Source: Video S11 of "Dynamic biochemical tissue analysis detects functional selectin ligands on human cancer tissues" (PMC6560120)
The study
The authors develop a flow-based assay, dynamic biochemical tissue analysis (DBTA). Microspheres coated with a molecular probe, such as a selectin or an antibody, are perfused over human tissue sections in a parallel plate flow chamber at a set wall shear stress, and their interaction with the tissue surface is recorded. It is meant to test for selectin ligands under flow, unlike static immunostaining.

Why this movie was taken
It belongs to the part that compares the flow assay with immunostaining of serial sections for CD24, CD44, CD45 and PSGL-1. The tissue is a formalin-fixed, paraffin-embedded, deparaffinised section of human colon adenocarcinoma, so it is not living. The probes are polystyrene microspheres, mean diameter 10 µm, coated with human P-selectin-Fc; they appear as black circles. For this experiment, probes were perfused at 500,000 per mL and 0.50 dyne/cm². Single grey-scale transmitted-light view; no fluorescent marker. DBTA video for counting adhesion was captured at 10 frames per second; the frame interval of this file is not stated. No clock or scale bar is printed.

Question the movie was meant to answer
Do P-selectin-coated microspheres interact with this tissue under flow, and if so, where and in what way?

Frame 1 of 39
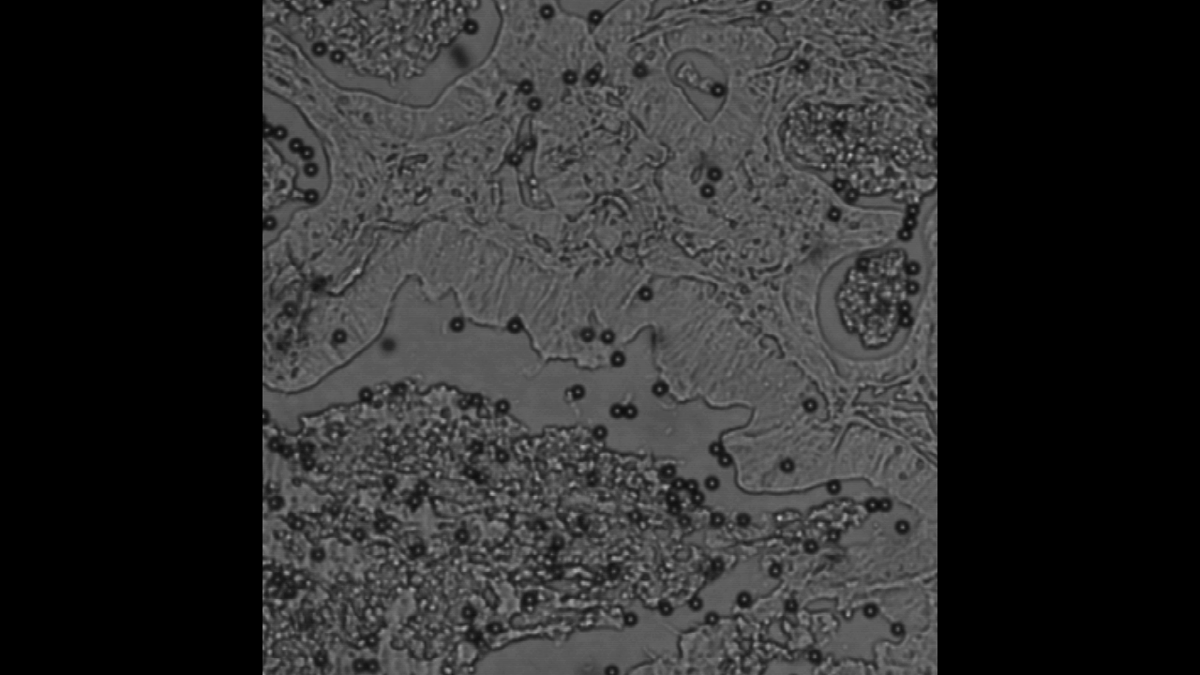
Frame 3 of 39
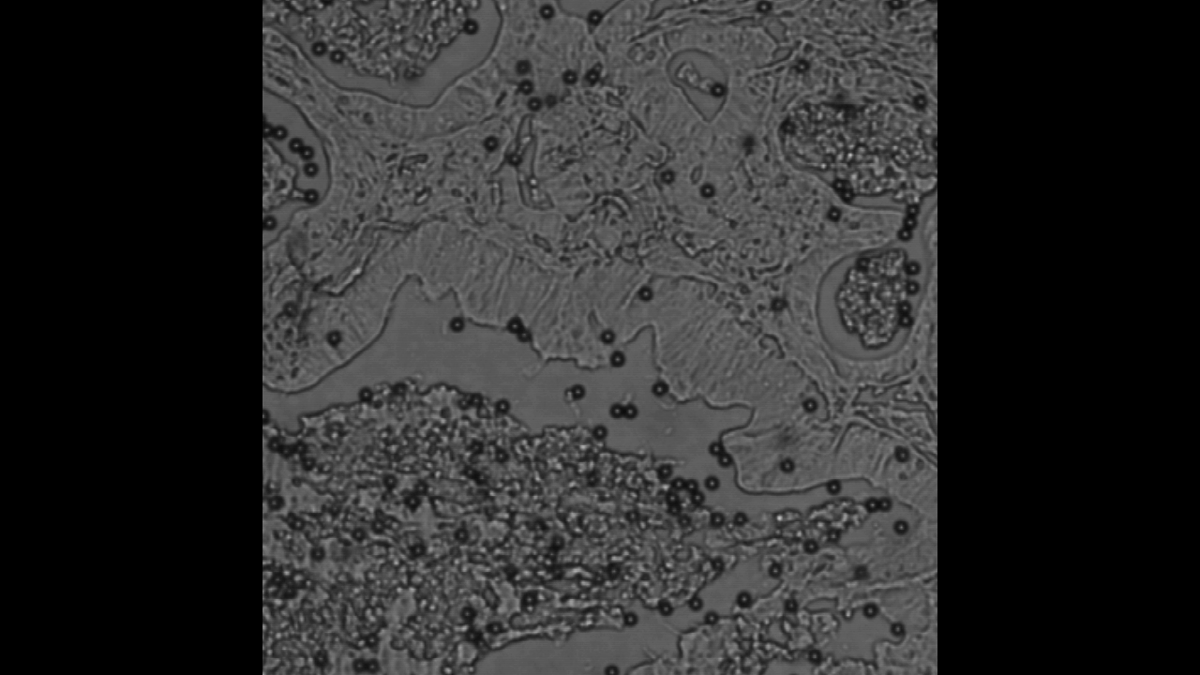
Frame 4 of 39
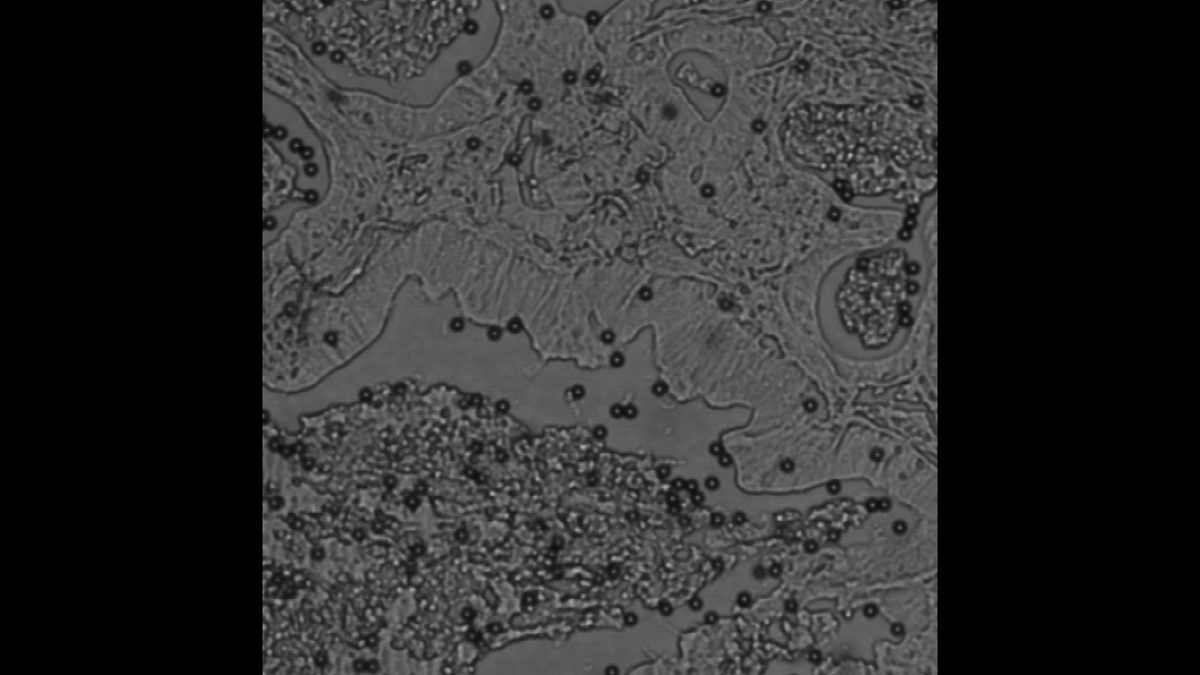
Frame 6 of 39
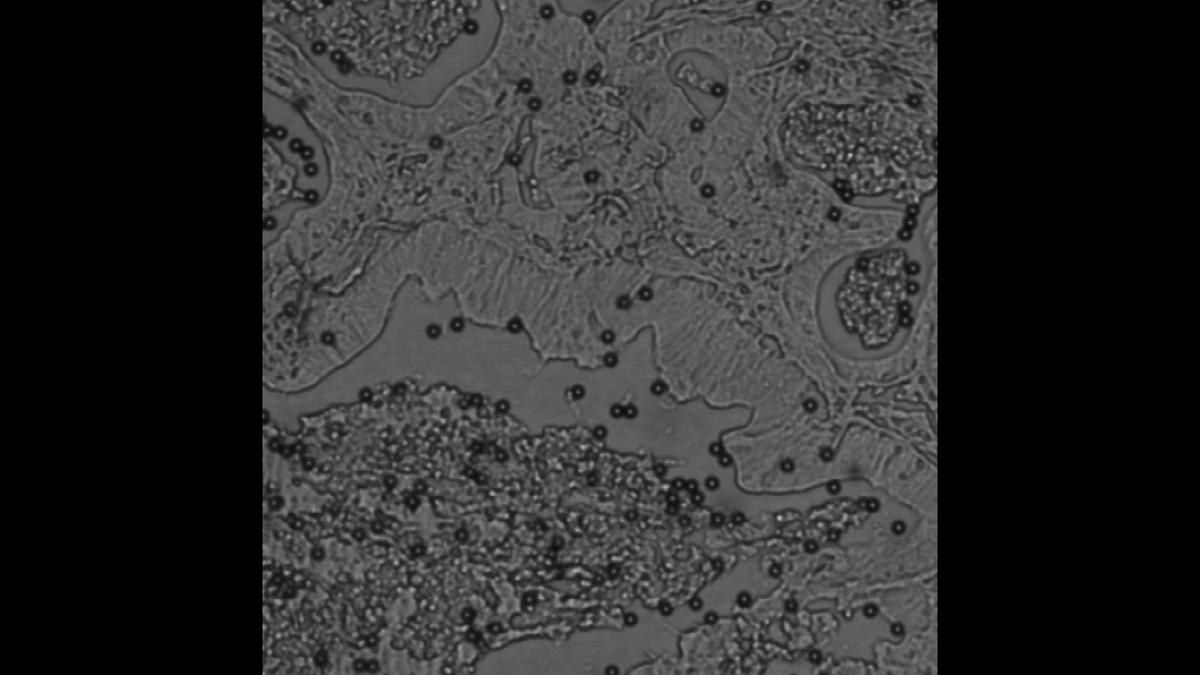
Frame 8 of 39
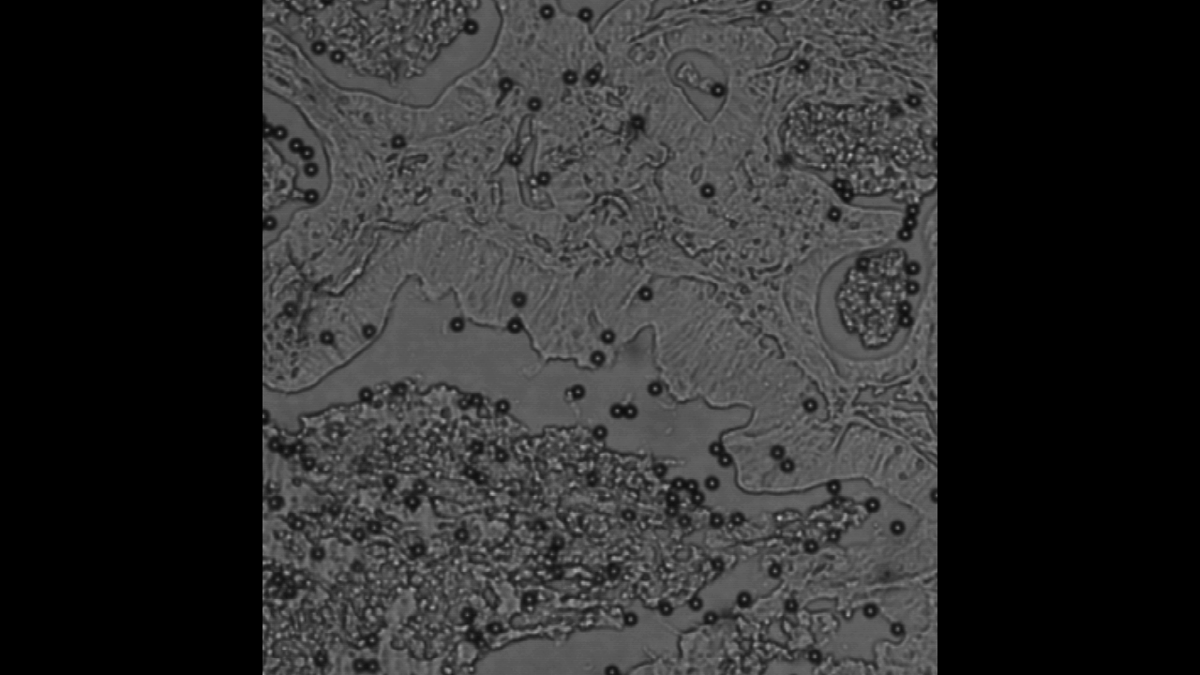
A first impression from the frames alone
Firmly held beads form rows on gland rims that lie on the side the flow comes from. Seen: flow runs from right to left. Several beads line the right-hand rim of the small round gland while its opposite gap is almost empty, and another row lines the right-hand border of the left-edge gland, where one of the two new captures occurs. Inference: these are places where flow crosses from tissue into a lumen or meets luminal contents, so beads may lodge at a step or settle in slower fluid. Apical glycocalyx ligands are an alternative, but alone they should decorate both sides of a gland. The summary ranks tissue compartments without considering orientation to flow, which could bias comparison with immunostaining.

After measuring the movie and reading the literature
Beads sit on debris edges, not gland walls
In one colon cancer section, 25 of the 41 held beads near a border beside open space lay on the edges of material inside the glands, and 16 of those 25 faced the oncoming flow, but the movie cannot show whether the flow, the shape of the section or the sticky molecules put them there.

Three tests the claim needs are missing or failed. Flow reversal was not done. No control-bead or EDTA movie of this field was available. The direct comparison of upstream with downstream edges did not reach significance (16 of 19 beads, p=0.15).

The movie shows P-selectin beads flowing right to left over a fixed colon adenocarcinoma section. The rows the first reader saw are real and stationary, but they are not on gland rims. In the small round gland, 4 beads are in the right gap and 0 in the similar left gap; all 4 lie closer to the granular luminal contents (2-6 um) than to the epithelium (8-13 um). All 7 beads in the left-edge gland are also nearer the contents, though 3 are almost midway, and its opposite side is outside the movie. The chain above sits on one septum tip.

I traced all clear lumen borders by hand, unblinded. Of 102 held beads, 41 lie near one: 25 on contents and 16 on epithelium. On contents, 16 of 25 face upstream, 6 lie along the flow and 3 face downstream. The bias survives a clustering-preserving null (p=0.004), other thresholds and removal of any one border (p=0.001-0.014). What it establishes is a contrast between edges across the flow and edges along it. Outside the flagged glands, upstream and downstream densities are close (2.23 and 1.82 per 100 px; binomial p=1.0). Epithelium shows no bias, and its entry-facing rims, the first reader's main site, have the lowest density. One of two beads at such a rim stopped.

Other evidence is neutral or against. S12-S15 do not show the pattern, with an unvalidated detector. Fig. 5c shows many beads on a downstream-facing contents edge.

Two accounts remain close. Moving beads meet across-flow edges more often and may be caught at a step of luminal material (about 0.45), or the contents and unseen mucus carry patchy ligand (about 0.38). Cause and step height are untested. Fig. 5b shows substantial adhesion left in EDTA, so some holding here need not be selectin-specific, but where it occurs is unknown.

The paper pools all adhesion per area and does not analyse orientation in the text read; Fig. 5c shows the left row without comment. The group's L-selectin paper attributes heterogeneity to ligands. The remaining value is a modest caution about section geometry in one field.

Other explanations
1. Patchy ligand on luminal contents or unseen mucus, direction irrelevant (0.38). For: 25 of 41 border beads are on contents; epithelium shows no orientation effect; beads also line downstream edges in Fig. 5c; upstream v downstream p=0.15. Against: along-flow contents edges are sparse, 6 on 942 px; one piece of contents has beads on one side only (n=1 gland).
2. First reader's rim model, flow dropping from tissue into lumen (0.05). For: 1 of 2 beads stopped on such a rim. Against: entry-facing epithelium has 5 beads on 1117 px, 0.45 per 100 px; 0 of 4 small-gland beads and 0 of 7 left-gland beads are nearer the rim than the contents.
3. Chance, or bias from choosing striking rows and unblinded tracing in one field (0.12). For: without flagged glands the contents effect weakens to p=0.013 and the upstream excess disappears. Against: leave-one-border-out p=0.001-0.014.
4. Apical glycocalyx on the epithelium. Against: epithelial edges 0.45-0.82 per 100 px; row beads 8-28 um from the rim.
5. Non-specific holding, compatible with 1 or with geometry. Fig. 5b: about 105 per mm2 with EDTA v 245 without, hIgG about 30, read off the plot; its location on the section is unknown. In Fig. 6 the colon adenocarcinoma EDTA bar is a much smaller fraction, so this is not constant.

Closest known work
Nearest opened: PMC5345883 (keyword passages), same group, L-selectin beads on 5 um colon cancer sections at 0.5 dyn/cm2, with tracks and a contour map; heterogeneity is attributed to ligand distribution. Same assay; the passages returned contain no border-orientation or relief analysis. Left as new here: counts by border type and orientation in one field.
PMC5555679 (keyword passages): simulation of 4-8 um particles over 4 um grooves in shear; roughness changes particle motion by mechanical and hydrodynamic interactions. Differs: a model, reports repulsion, no tissue.
PMC5663538, PMC4694797 and PMC5930952: search listings only, not opened.
That particles meet across-flow edges and obstacle faces more often is established knowledge, not from a paper read here.

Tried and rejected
Upstream-specific capture: my first reading, narrowed after the direct test gave p=0.15, and p=1.0 without the flagged glands. Rim capture: 1 of 2 beads. Automatic lumen segmentation missed small lumens, so borders were traced by hand. Gradient orientation in S12-S15 under-powered, S13 opposite in sign (6 beads). High-speed linking too ambiguous for capture rates. S2 also has held chains and small rows on nearly blank background, so a row alone is weak evidence; file list and legend disagree on whether S2 is hIgG or EDTA, so it was not used as a control.

